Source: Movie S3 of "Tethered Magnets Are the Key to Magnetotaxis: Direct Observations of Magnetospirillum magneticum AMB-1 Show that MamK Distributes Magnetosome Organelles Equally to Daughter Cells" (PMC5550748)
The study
Magnetotactic bacteria make magnetosomes, membrane-enclosed magnetic organelles. The actin-like protein MamK forms filaments associated with them. The authors film living cells by HILO (inclined-light-sheet) fluorescence microscopy, with and without the mamK gene, to test what MamK does to magnetosome position and movement during the cell cycle.

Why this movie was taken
It shows the cells behind one figure on magnetosome inheritance: a wild-type cell (13 h of observation) and two mamK deletion cells (5 h each). The clips seem to play one after another, with titles such as "mamK deletion"; this order is inferred from the caption and end frame. Green is MamC-GFP, a tagged magnetosome membrane protein that reports magnetosome position; some of the tagged protein is also found outside the magnetosome fraction. Grey appears to be the bright-field image of the cells. Cells are held under a gellan gum pad. Frames are 1 min apart; no clock or scale bar is visible in the frames supplied.

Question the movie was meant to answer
Where is the magnetosome signal over time in cells with and without MamK, does it move, and how is it shared between daughter cells if a cell divides?

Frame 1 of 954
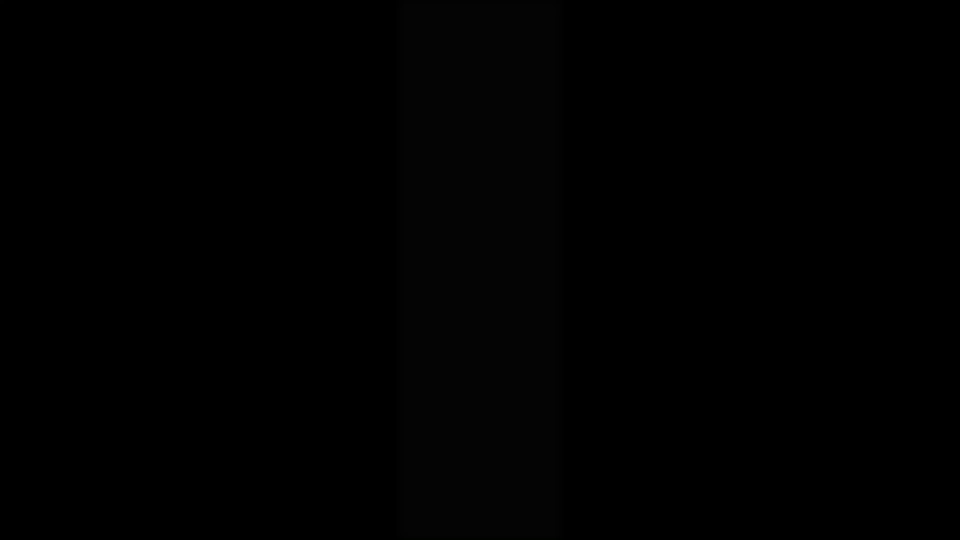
Magnetospirillum magneticum AMB-1 is a spiral bacterium that carries its own compass: magnetosomes, pockets derived from the inner membrane in which magnetite crystals grow. From other work, these organelles line up along the cell's long axis, so their small magnetic moments add up and passively turn the swimming cell along the geomagnetic field. MamK, an actin-like ATPase, polymerises into filaments beside the chain, and adaptor proteins such as MamJ are thought to link the two.

Division poses a problem, because each daughter needs a share of organelles that attract one another magnetically and could clump or drift. In the related species M. gryphiswaldense, MamK dynamics have been linked to moving the chain to midcell after division. Here MamC-GFP marks the magnetosome membrane, so comparing wild-type with mamK deletion cells asks whether the filaments hold magnetosomes in place, move them, or both, and whether daughters inherit them evenly. Because some MamC-GFP lies outside the magnetosomes, diffuse signal should not be read as organelles.

The cell's state cannot yet be judged: this frame shows only a near-black, featureless panel even when brightened, with no cell outline or MamC-GFP pattern, probably a fade-in. It is not evidence that magnetosomes are absent.

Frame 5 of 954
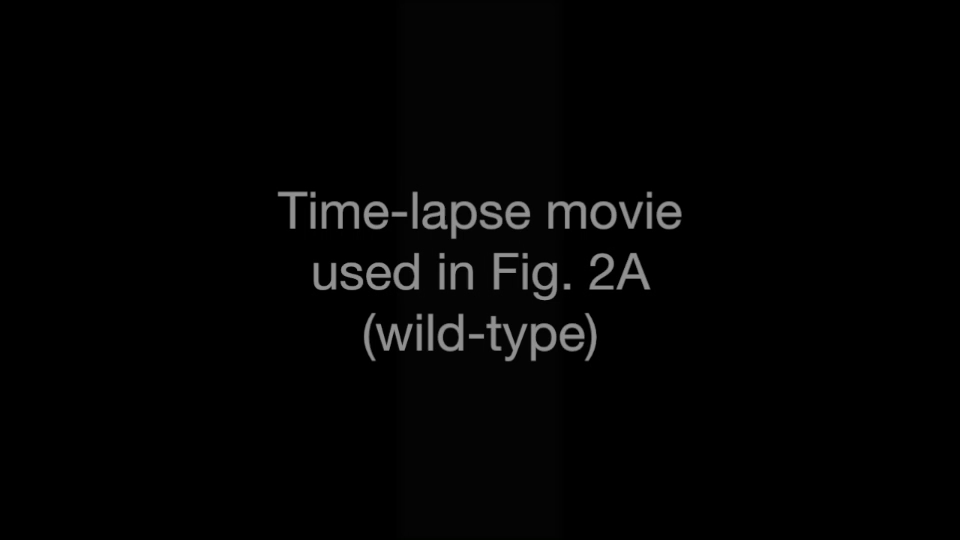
The title now identifies the first bacterium as wild-type, the Fig. 2A cell, so it should carry an intact mamK gene and be able to build MamK filaments beside its magnetosomes. That makes it the reference for the two deletion cells. No cell outline or MamC-GFP signal is visible yet, so nothing has been learned about where its magnetosomes lie or whether they move, and these title frames should not be counted as minutes of the cell's life.

When the cell appears, two behaviours need separating. If filaments anchor the organelles, MamC-GFP should keep its pattern along the cell axis from minute to minute, and a division through that pattern would give each daughter a share. If filaments instead carry the chain, as proposed for M. gryphiswaldense, the signal should shift directionally, most tellingly toward the new midcell after division. Both could operate at different stages of the cell cycle.

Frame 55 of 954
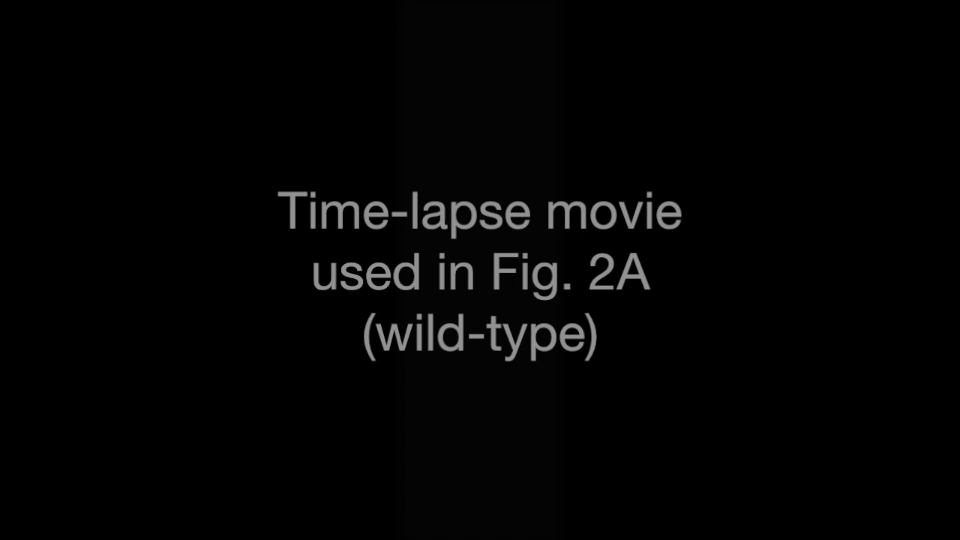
The wild-type cell has not yet come into view: only its title brightens and fades again over this interval, so the bacterium's magnetosomes, growth and division cycle remain unobserved. With frames 1 min apart only within the cell recordings, these 50 frames are not 50 min of the cell's life, and any timing of growth or division has to start from the first frame in which the cell appears.

That first cell image will set the baseline. The arrangement of MamC-GFP along the cell axis, and where it sits relative to midcell and the poles, is what every later position must be compared with. Because the cell itself may grow or shift under the gellan pad, magnetosome movement should be judged against the cell's own outline. A signal that travels with the whole cell body would not show that MamK filaments transport the organelles.

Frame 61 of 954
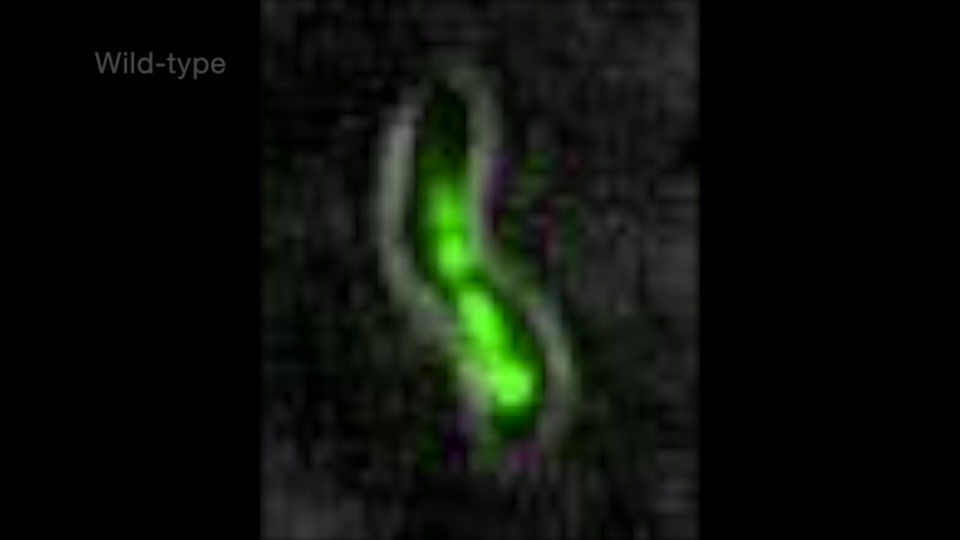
The wild-type cell carries its magnetosomes as a line along its axis, the arrangement that would let their small moments add into one compass needle. MamC-GFP forms an elongated, patchy signal that follows the bends of the spiral body and seems to hug the inner side of each curve. In AMB-1, the membrane protein McaA is known to mark this inwardly curved membrane and, with McaB on the magnetosomes, to help set where they sit (PMC9512821), so membrane anchoring may act here alongside MamK.

The line is neither continuous nor symmetric. A dimmer gap near midcell separates two stretches; the brighter one reaches close to one pole, while the opposite pole is nearly free of signal. AMB-1 chains are normally fragmented, with empty magnetosomes between crystal-bearing ones (PMC9512821), so the gap could be a space between groups or just less MamC-GFP; single organelles are not resolved. If the cell divides near this gap, each daughter would already hold a share, though perhaps unequal. No clear constriction is visible, and the pattern is unchanged between the first two cell images, so this is only the baseline.

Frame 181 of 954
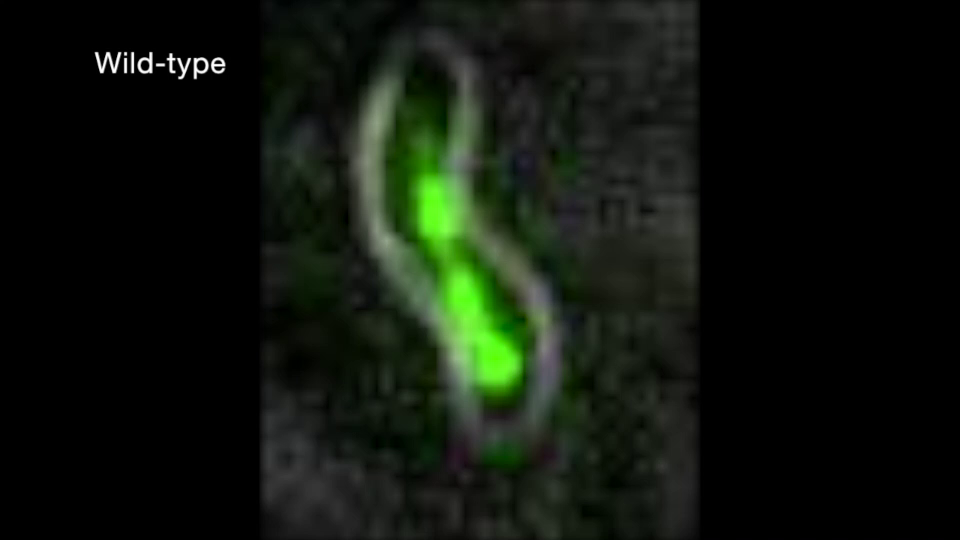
The wild-type cell holds its magnetosomes in place. The two MamC-GFP stretches keep their order, their path along the inner curves and the gap between them near midcell. The small shift of the signal goes with the whole cell body, so it is not transport along the cell. Against free diffusion or magnetic clumping, this steadiness points to anchoring, probably by MamK filaments with their adaptors, though only the deletion cells can test MamK's part.

The stretch farther from its pole looks slightly more compact at the end, but its length varies between images, so I would not call it a rearrangement. The cell keeps the same pole-to-pole length throughout and shows no clear constriction, so it is not yet visibly growing or dividing. The early brightening is partly the clip fading in, not new MamC.

On timing, 23 h of observation would need about 1,380 one-minute frames if the clips play in sequence, so movie frames cannot safely be counted as minutes.

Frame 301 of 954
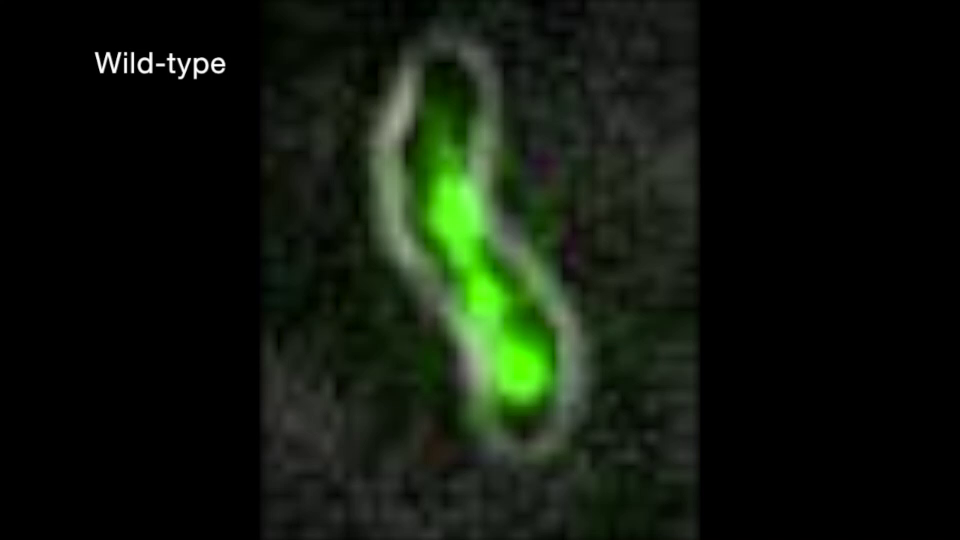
The wild-type cell now grows while its magnetosomes keep the same axial path. Its pole-to-pole length increases by about 8%, steadily from shortly after the interval begins, and the main MamC-GFP patches stay in order with only a slight widening of their spacing. The array is thus carried by a growing cell instead of running to a pole or collapsing into a clump, as anchoring along the membrane would predict.

Within the array, the original gap near midcell fills progressively with MamC-GFP. Total signal also rises by roughly a third, so the filling may reflect more tagged protein or better focus as much as magnetosomes added or moved into the gap. In AMB-1, new magnetosomes are known to be added between existing ones (PMC9512821), which would suit this site. A second dim zone, between a small patch just past midcell and the compact patch toward the well-filled pole, becomes clearer midway but partly refills, so it is not lasting subgroup separation.

No constriction is visible, so this is not yet partitioning. The faint haze toward the emptier pole may be non-magnetosome MamC-GFP.

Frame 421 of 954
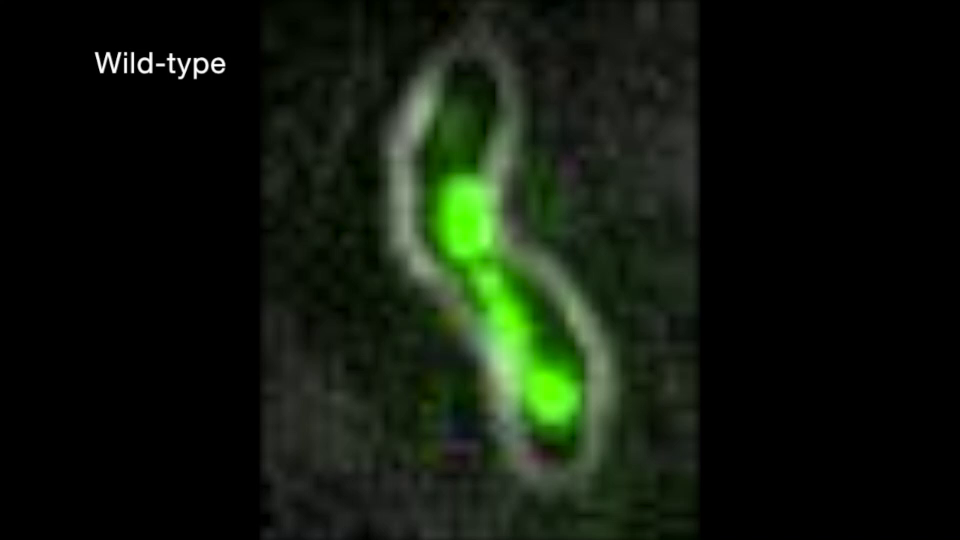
The wild-type cell keeps growing while its magnetosomes stay organised along the axis. The bacterium is about 5% longer over the interval, and the two main MamC-GFP patches sit farther apart, though each remains about as far from its nearer pole as before. Cell extension between the patches would explain this without long-range transport along MamK, although a change in tilt could mimic part of it.

The patch nearer the emptier pole loses its tapered tail late in the interval and becomes compact, so the bridge across midcell recedes to a thin MamC-GFP link. Magnetosomes may be packing more closely there, held against free movement by MamK and its adaptors. The total signal also falls back from its peak, so bleaching or depth could thin the link too. The inner bend looks sharper, but without a clear pinch from both sides I would not call it division.

The dim zone nearer the well-filled pole deepens, partly refills and deepens again; changing focus or small local movements fit this better than subgroups parting for good.

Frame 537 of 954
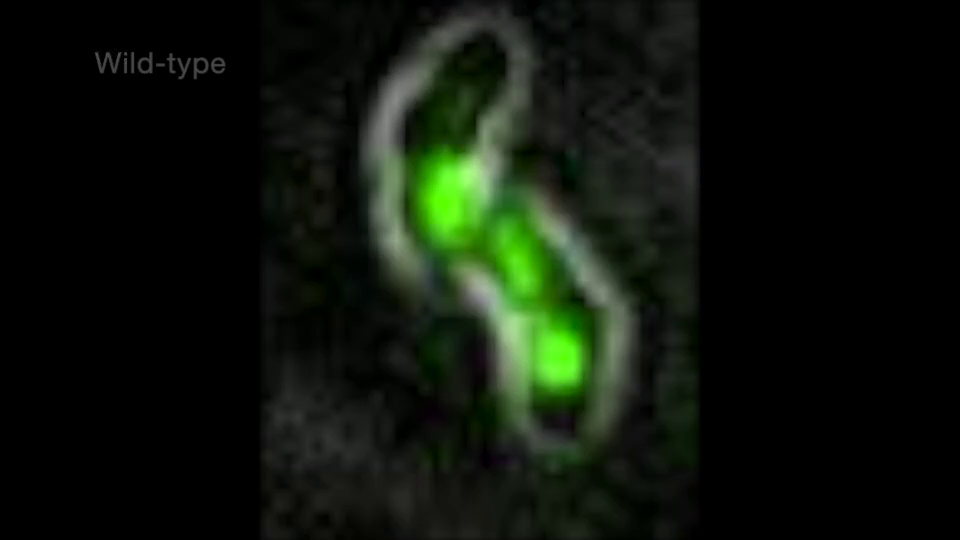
The wild-type cell now appears to be dividing through its magnetosome array, leaving a share on each side. The thin MamC-GFP link across midcell fades first, to a dark gap that is deepest at about frames 440-450; the body then kinks sharply there. The outline becomes indented on one side and, by the end, is interrupted on both sides, as if the halves were pulling apart. The gap narrows later as the kink brings the two stretches side by side, but they stay distinct. Separation cannot be confirmed.

The prospective daughter with the emptier pole keeps one compact patch near the division site; its sibling keeps a short line plus a patch toward the old pole. Neither group travels to its new midcell during this interval, so inheritance here looks like cutting an array held in place, probably with help from MamK. In M. gryphiswaldense the chain is cleaved by a septum that constricts from one side (PMC5059902), and bending is thought to help pry magnetic chains apart by leverage; the one-sided notch and kink may do the same here. With the title fading, any later repositioning may go unseen.

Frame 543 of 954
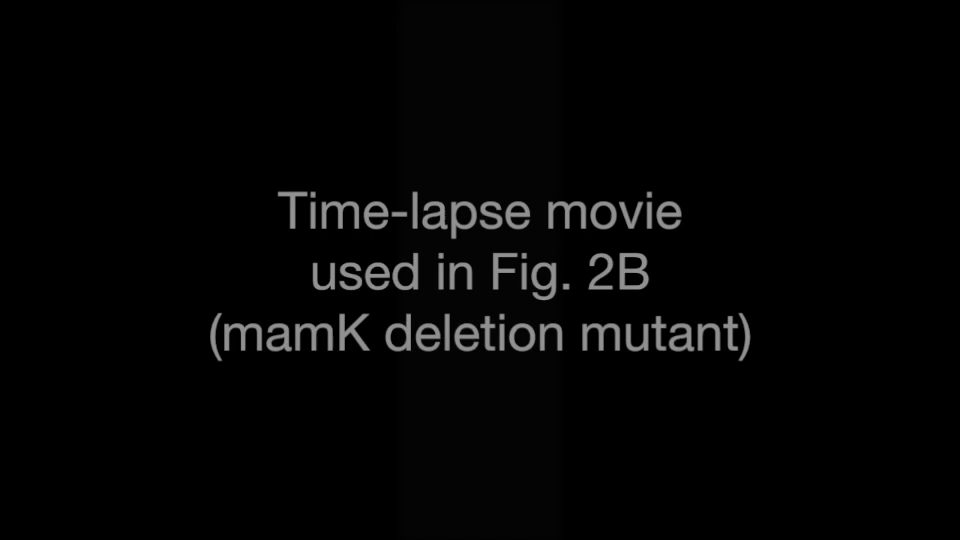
The wild-type record closes with its magnetosomes divided between two prospective daughters but before either can be followed further, so whether MamK later moves the groups to the new midcells stays open for this cell. The clip occupies about 480 movie frames; if it spans the full 13 h, each frame averages over 1.5 min, which supports not reading frames as minutes.

The next bacterium, named by the title as the Fig. 2B mamK deletion mutant, is not yet visible. In earlier work on AMB-1, losing mamK scattered the magnetosomes instead of leaving a well-ordered chain. If MamK anchors them, MamC-GFP should now wander along the cell between images, and a division could share it unevenly. If position stays steady, other tethers may suffice, such as membrane attachment or the MamK-like protein that AMB-1 also encodes. Because that second actin-like protein may remain, this deletion need not remove every such filament.

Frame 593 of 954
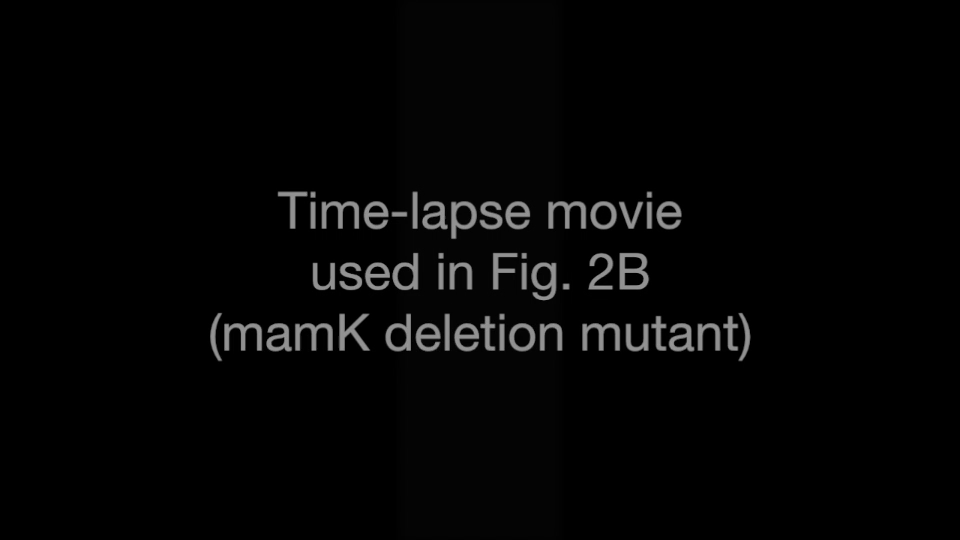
The mamK deletion cell is still not visible: only its title brightens and fades, so nothing has yet been learned about its magnetosomes, and this interval adds no time to its life.

When the cell appears, the kind of movement will matter as much as its presence. An unanchored organelle of roughly 100 nm could probably diffuse an appreciable part of the cell length within a minute, so free magnetosomes should change place irregularly from image to image. Slow drift or occasional jumps would instead suggest that they remain partly restrained. In AMB-1, electron tomography has shown many magnetosomes as invaginations still continuous with the inner membrane, which could slow them even without MamK. Magnetic attraction could also pull neighbours together, so a merging of MamC-GFP patches would not by itself show active transport.

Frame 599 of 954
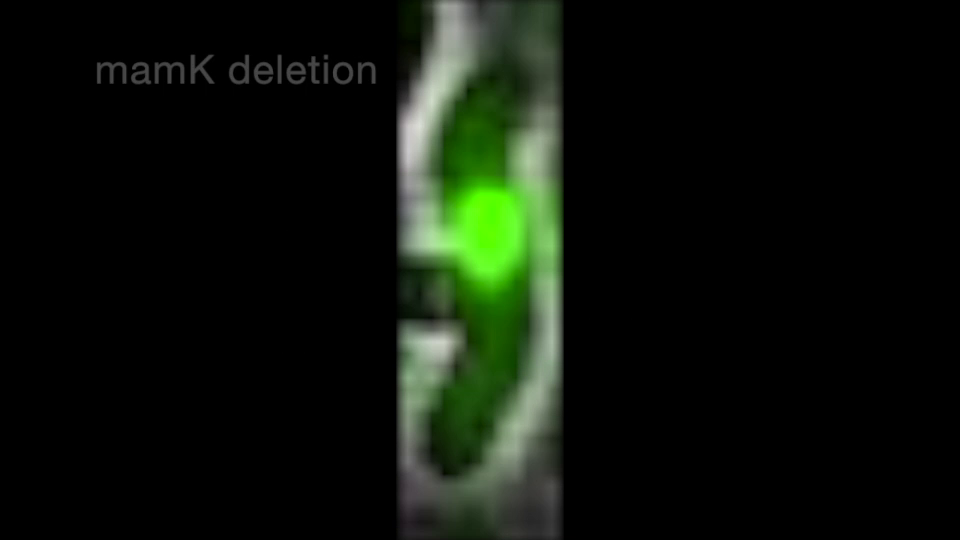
The first mamK deletion cell concentrates its bright MamC-GFP in one compact patch slightly to one side of midcell, instead of spreading it along the axis as the wild-type cell did. Without MamK filaments to keep magnetosomes spaced out, magnetic attraction could have drawn several into a clump, although a short group would look the same at this resolution, and an aggregate of the tagged protein is also possible. Earlier work reported scattered magnetosomes in this mutant, so a single patch may be only one of the arrangements these cells can adopt.

The rest of the cell body carries a dim, fairly even signal, probably MamC-GFP outside magnetosomes plus background, so it should not be counted as dispersed organelles.

This is the baseline only: one image cannot show whether the patch is mobile. No clear constriction is visible. If the cell divided at midcell with the patch staying here, one daughter would probably inherit most of the signal.

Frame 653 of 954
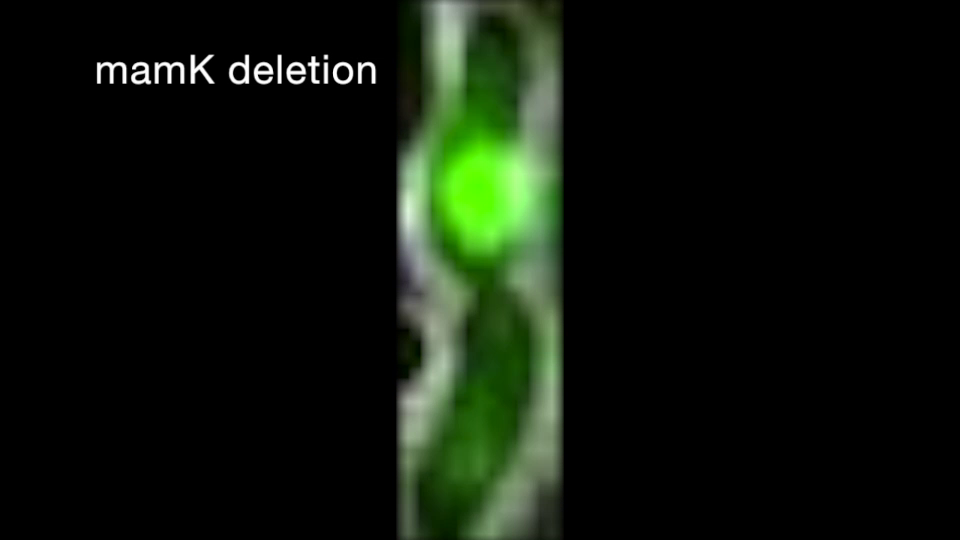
The mamK deletion cell is growing and beginning to divide with essentially all its bright MamC-GFP on one side of the division site. The bacterium lengthens steadily until its far end reaches the edge of the view. A waist then forms near midcell, deepening late and indented on both sides by the end, which suggests septation, although the halves are not yet separate. The single patch lies wholly in one prospective daughter; the other carries only dim, diffuse signal, so it may inherit few or no magnetosomes. Wild-type's spread-out array was instead split by the cut.

The patch does not wander along the cell. It jitters slightly, partly with the whole cell body, and late on sits a little farther from the waist. That argues against freely diffusing organelles: a clump is probably too bulky to diffuse quickly, or is still membrane-bound. MamK may therefore matter here for spreading magnetosomes across midcell as much as for holding them still, but one cell cannot settle that.

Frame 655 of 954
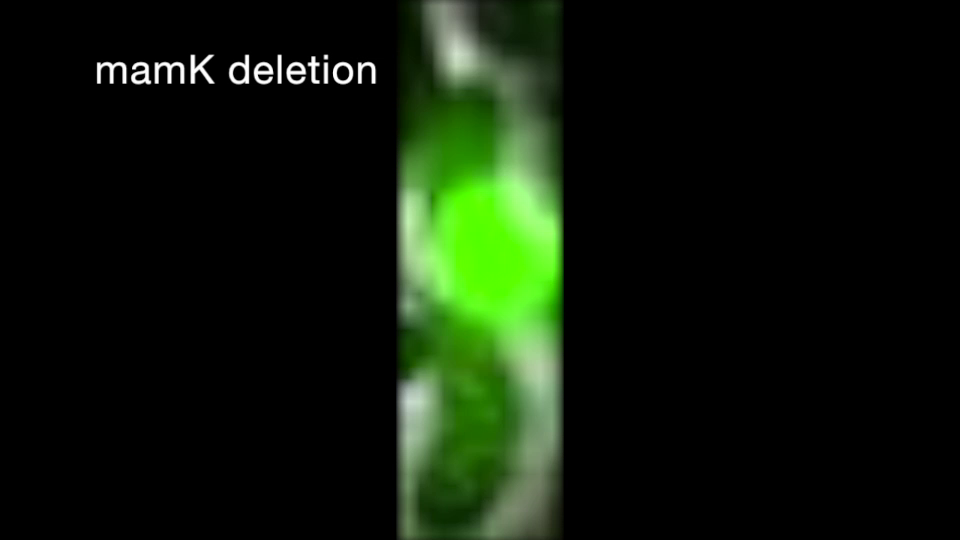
The mamK deletion cell did not undo its division: the recording itself changes abruptly. Within two movie frames the outline alters throughout, the body looks shorter, the waist is no longer seen, and the MamC-GFP patch covers about two and a half times its former area. Neither reversal of a deep constriction nor such rapid synthesis of MamC-GFP is plausible. A return to the start of the clip does not fit either, because the patch was never this large earlier: its size stayed nearly constant from the first image to the waist stage. The dark space beside the cell keeps its place and the title remains, so this is probably the same cell seen after a refocus, a roll, or a cut in the recording.

The jump is therefore not magnetosome movement, and brightness should not be compared across it. The patch still lies to one side of midcell. The earlier images ended before the halves visibly separated, and the loss of the waist from view makes even the constriction less secure; one-sided inheritance stays possible but unconfirmed.

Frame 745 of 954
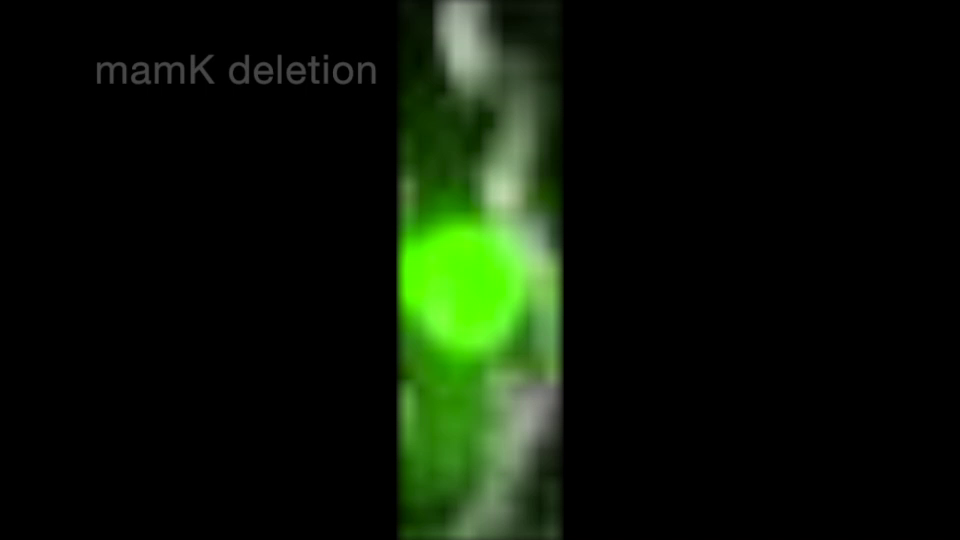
The mamK deletion cell keeps nearly all its bright MamC-GFP in one large compact patch, which does not spread toward the poles. The patch sits almost still until about frame 715, then shifts toward one pole by roughly a tenth of the visible cell length and from one side of the body to the other, while the bends of the outline also move. A whole-cell drift or roll could explain most of this, though some slippage within the cell cannot be excluded. Persistent clumping without free diffusion suggests that losing MamK leaves these magnetosomes bunched but still restrained, perhaps by membrane attachment or sheer bulk.

Smaller MamC-GFP spots behave differently. A faint one appears inside the opposite half for a few images near frame 680 and a brighter one near 695, each soon lost. Another comes and goes beside the large patch between about 715 and 735. These may be small magnetosome groups moving through the illuminated layer without MamK to hold them, although tagged-protein aggregates would look the same, and the last lies at the cell edge and could belong to the adjoining cell.

No comparable waist forms and, as the title fades, no separated daughters have been seen, so inheritance remains unresolved.

